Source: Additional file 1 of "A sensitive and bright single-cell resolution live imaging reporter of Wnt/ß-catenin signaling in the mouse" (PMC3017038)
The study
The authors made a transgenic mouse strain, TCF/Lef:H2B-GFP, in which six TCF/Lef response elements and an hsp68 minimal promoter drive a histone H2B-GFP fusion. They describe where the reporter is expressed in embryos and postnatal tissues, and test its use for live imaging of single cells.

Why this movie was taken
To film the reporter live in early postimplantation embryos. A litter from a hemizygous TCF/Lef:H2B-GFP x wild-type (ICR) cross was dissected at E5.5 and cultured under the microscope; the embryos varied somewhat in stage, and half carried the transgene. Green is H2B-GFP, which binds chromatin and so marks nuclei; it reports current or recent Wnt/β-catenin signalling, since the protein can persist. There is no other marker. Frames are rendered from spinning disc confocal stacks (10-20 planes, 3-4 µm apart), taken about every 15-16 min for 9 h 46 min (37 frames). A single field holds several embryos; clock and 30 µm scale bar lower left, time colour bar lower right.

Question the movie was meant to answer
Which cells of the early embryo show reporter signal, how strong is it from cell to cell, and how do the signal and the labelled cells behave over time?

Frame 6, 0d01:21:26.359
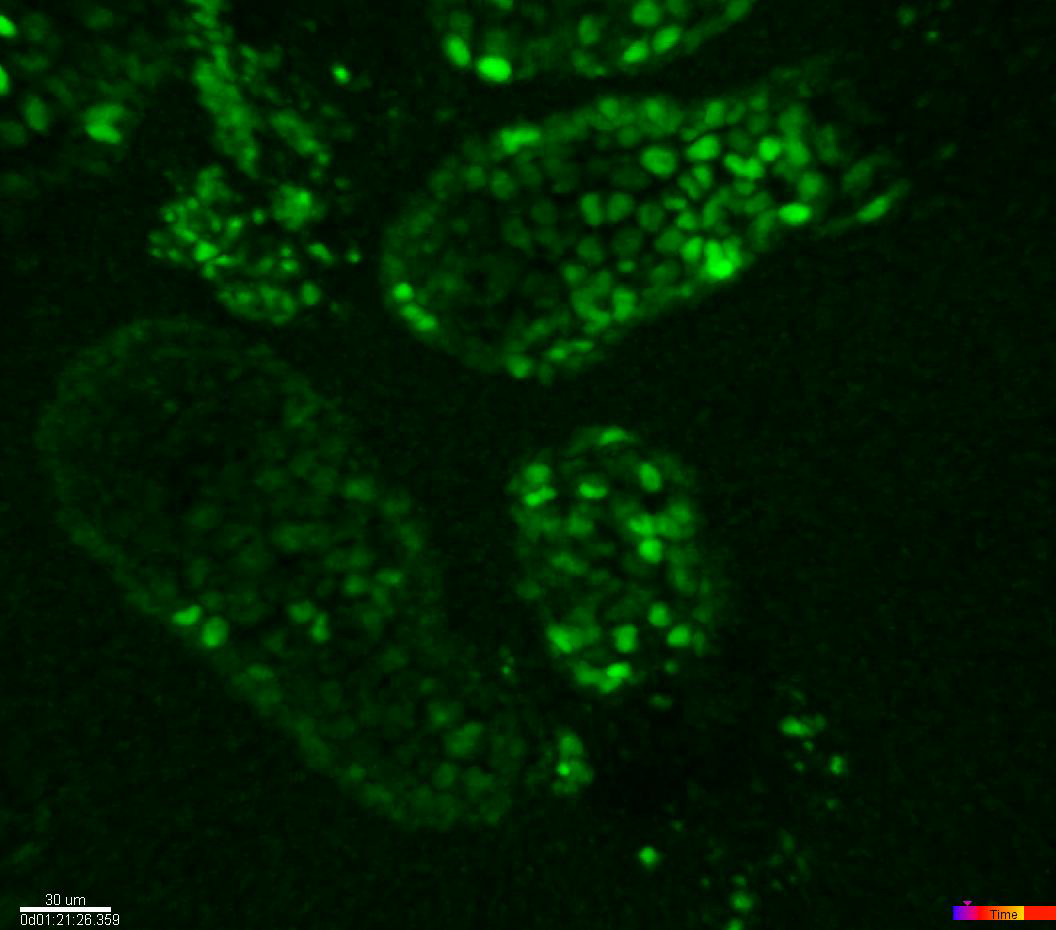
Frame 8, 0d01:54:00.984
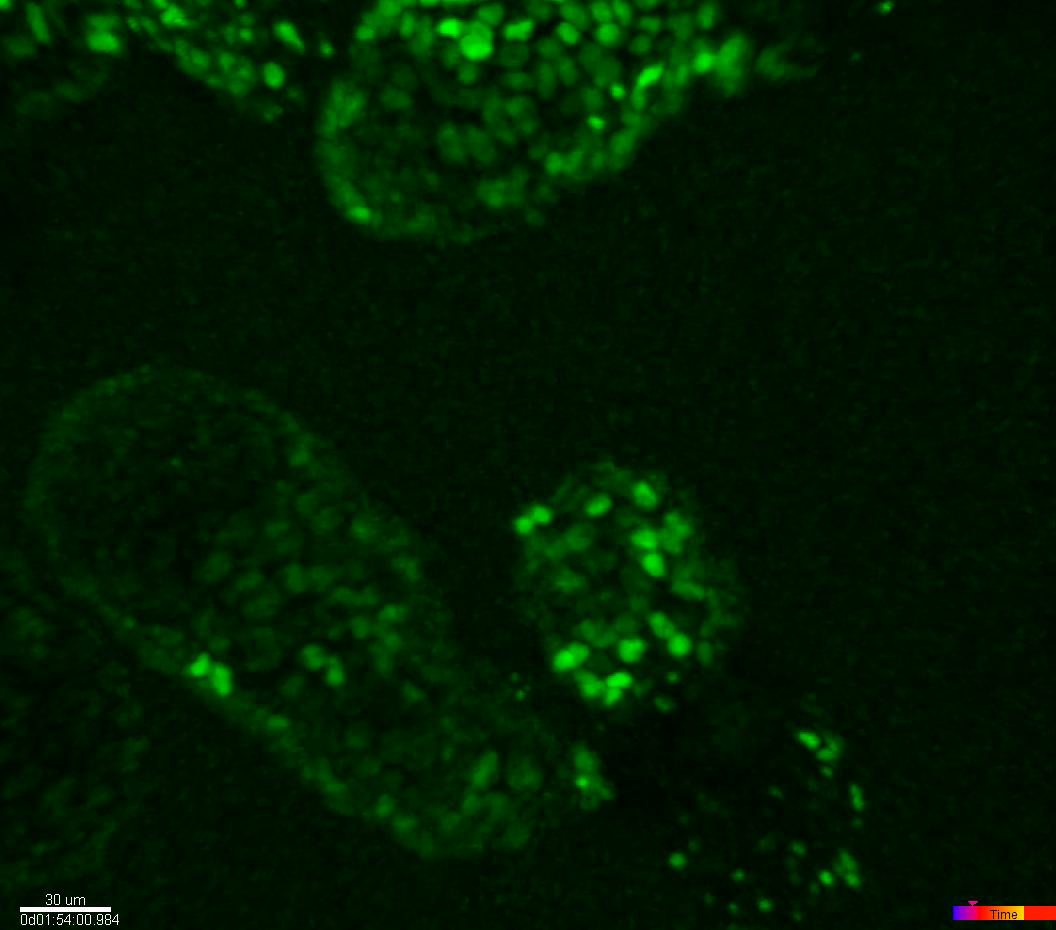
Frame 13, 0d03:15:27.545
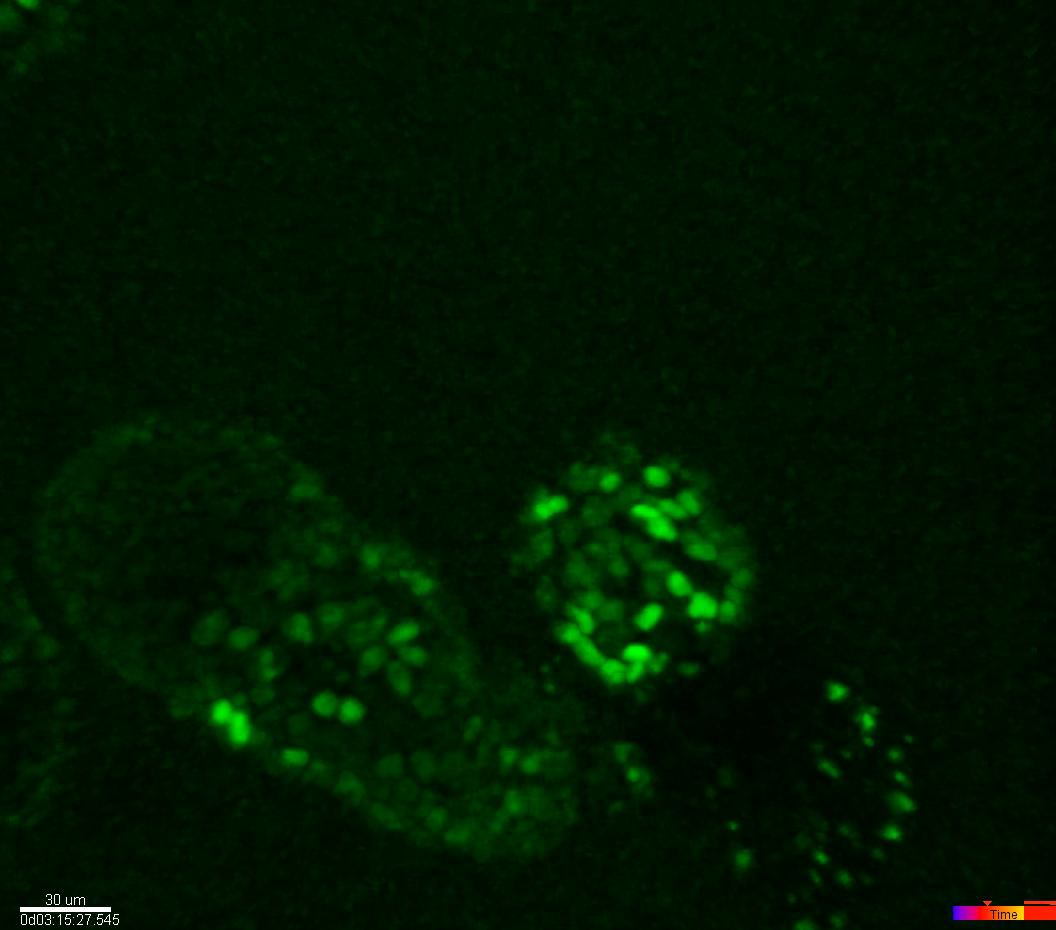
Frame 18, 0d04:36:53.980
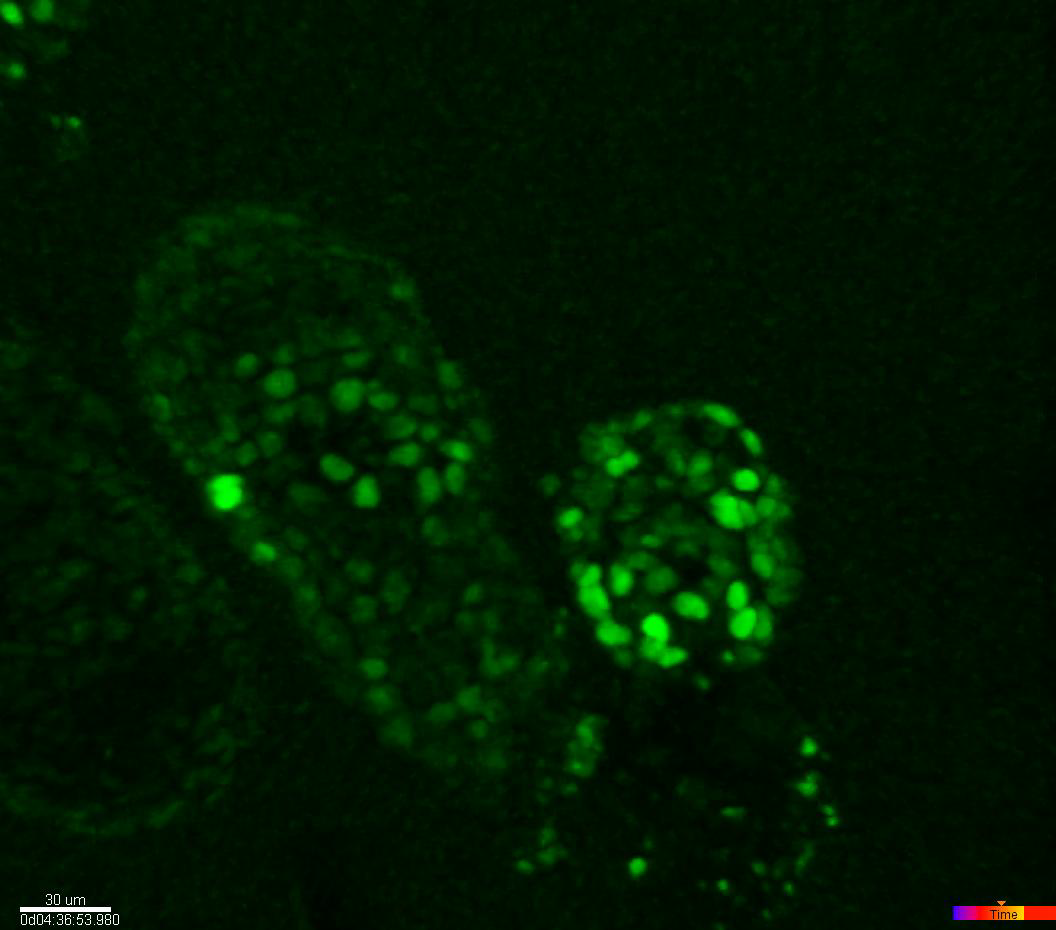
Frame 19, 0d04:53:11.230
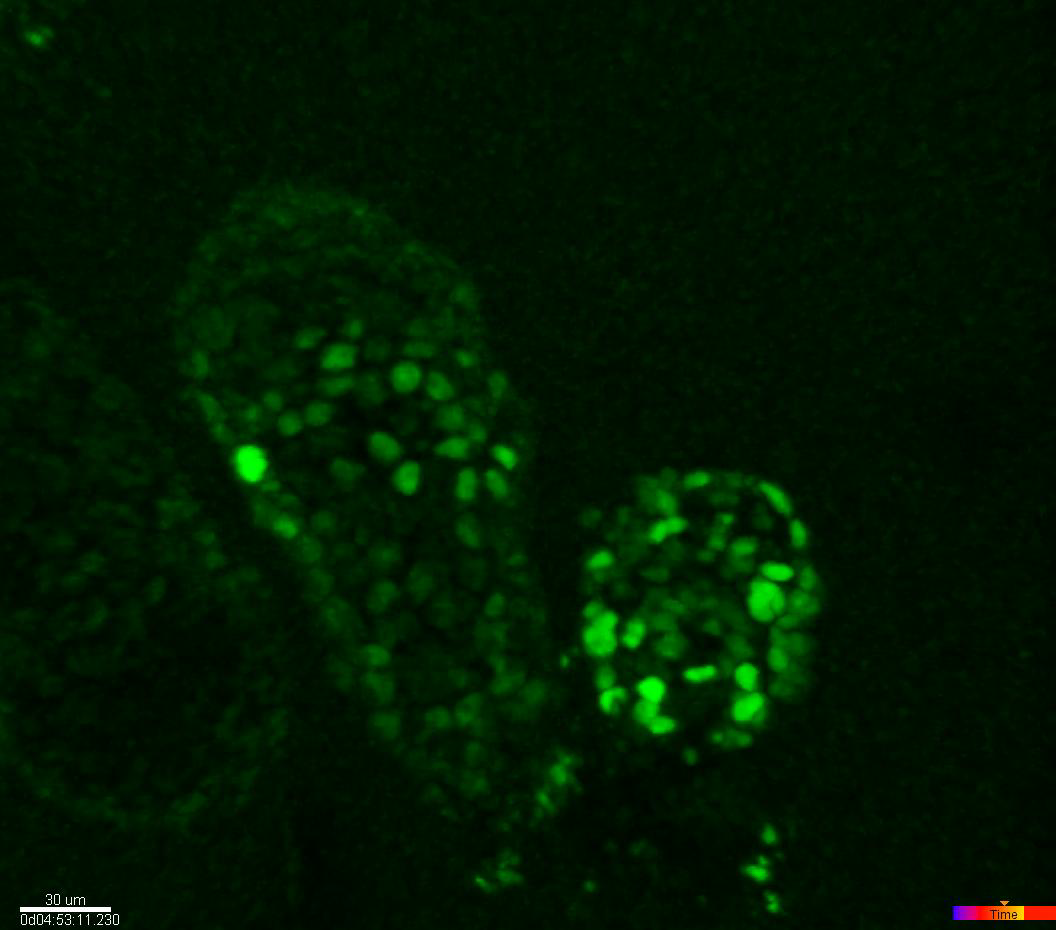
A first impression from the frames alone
Shared reporter rise comes before a cluster of divisions, possibly linking reporter build-up to the cell cycle. Seen: mid-embryo nuclei become about twice as bright between about 1.5 h and 5 h and then level off; the densest run of divisions in the same region follows (about 5 h 26 min to 7 h 20 min). The smallest embryo's strongest nuclei hardly change early on. Established: H2B-GFP accumulates over interphase and is shared between daughters at mitosis, and Wnt/LRP6 responsiveness is reported to peak around G2/M in other cells. Inference: the rise and plateau may partly reflect a semi-synchronous cohort loading label before mitosis and diluting it afterwards, not only a new patterned Wnt signal. The same region also shifts and tilts at 4-5 h, so depth remains a serious alternative.

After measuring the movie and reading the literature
Reporter brightening is not tied to division
Cells in the outer layer of one young mouse embryo grow brighter for a Wnt reporter before several of them divide close together, but three of four neighbours that never divide brighten over the same hours, so this movie does not tie the brightening to the cell cycle.

The reader saw nuclei in the middle of the large embryo double in brightness, level off and then divide in a burst, and asked whether label build-up followed the cell cycle. What the claim needs most, total label per nucleus with a constitutive marker, cannot be had from rendered frames, so cause stays untested. But the paper's second movie marks individual visceral endoderm cells in the same embryo, including four chosen because they never divide, and these permit the reader's own refutation test.

The rise is real in this embryo. All 11 tracked cells that divide after frame 20 brighten 1.4-3.1-fold between about 1.5 and 5 h, against a steady background. Five divisions fall in frames 21-25, which the authors call near-synchronous; with 12 divisions in all this is not beyond chance (p 0.11-0.28).

Two parts of the description fail. There is no shared plateau: of 12 cells still undivided after frame 19, ten keep brightening and two flatten. Nor is the small embryo a steady control; its brightest nuclei rise from 137 to 207 before flattening.

Three of the four never-dividing cells rise 1.4-1.7-fold at the same clock time; the fourth does not, 0.92. That meets most of the stated refutation, from few cells. Several measurements lean the other way without reaching significance: dividers' median rise is a little larger (1.64 v 1.47, p = 0.18), burst cells rose more than later ones (p = 0.43), and earlier dividers tended to rise more (rho -0.43, p = 0.19). Six of nine followed daughters are dimmer than their mothers, as shared chromatin label must be; three are not. An apparently stronger contrast in my first draft vanished when Figure 5D' showed that two supposed non-dividers divide in the last frame.

Depth is a serious contributor. The distal cap changes from a hollow ring to a face filled with nuclei. Yet brightening has begun by frames 10-12 and neighbours differ widely, so depth alone is unlikely.

My reading, inferred, is ordinary: stable H2B-GFP accumulates in responding visceral endoderm, with an unresolved optical share, and divisions are superimposed. The nearest known work is the source paper itself, which reports increasing positive cells and near-synchronous division; Fucci imaging later showed coordinated division in this tissue, and accumulation of stable TCF reporters is a recognised limit. What is left as new is a negative test in one embryo.

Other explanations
1) Cell-cycle loading of a semi-synchronous cohort (the reader's). FOR: dividers' median rise is higher (1.64 v 1.47) and burst cells (frames 21-25) higher than later dividers (2.05 v 1.56); the correlation with division time has the sign expected. None is significant (p = 0.18, 0.43, 0.19). The one non-riser never divides, as this idea predicts. The nearest divider rose more in 5 of 6 pairs in a check (in that run two of the six 'non-dividers' were really frame-37 dividers). Label falls after division in 6 of 9 followed daughters (post/pre median 0.83; non-divider control 1.17). AGAINST: 3 of 4 non-dividers rise; no shared plateau (2 of 12 flatten); 3 of 9 daughters show no drop; clustering p 0.11-0.28; divider/non-divider difference absent before the cap turns (p 0.33-0.53, a check, old grouping). As main cause about 0.1; minor contribution about 0.3.
2) Depth or rotation alone: strong change of imaged face, but unequal neighbours and an early start. About 0.17.
3) Illumination or display gain: against it, flat background and flat dim neighbour, p99 40-45, frames 19-37 (no such control for frames 6-17). About 0.03. Display clipping (66-100% of top pixels in the bright lateral pair, frames 15-24) can mimic a plateau there.
4) New patterned Wnt signal: a stable reporter cannot separate new onset from continued synthesis; not testable here.

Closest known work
PMC3017038 (source, opened) is nearest: same embryo, same near-synchronous divisions, more reporter-positive cells with time. Left over: only per-cell brightness traces and the test against division, which is negative.
PMC6553843 (Antonica 2019, opened): Fucci imaging at E5.0-E5.5 shows coordinated division in embryonic VE within about 4 h (36.5% fall in S/G2/M cells). Same tissue and stage; no Wnt reporter.
PMC9395189 (quail TCF reporters, opened by passages): stable reporters, naming this mouse's H2B fusion as further stabilised, accumulate and are unsuited to temporal change. Other species; no division alignment.
PMC4874687 (cyclin Y family, opened by passages): Lrp6/Wnt signalling enhanced in mitosis in mammary cells. A precedent for the idea; other tissue, no such build-up.

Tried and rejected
The first draft's divider/non-divider comparison (9 v 6, p about 0.05) is withdrawn: two of the six divide in the last frame, and p ranged 0.03-0.18 with measurement settings. Its non-divider group curve omitted the one cell that did not rise. Registration of the second movie to the first was unstable and unused. Two runs stopped on script errors after printing; rerun in a check. One orange cell's division was corrected from frame 27 to 25. A small-embryo measurement contaminated by the embryo above was replaced. A mean-over-disc proxy for total label gave the same pattern but is not true total label. The dim embryo's frame-17 window includes the large embryo.

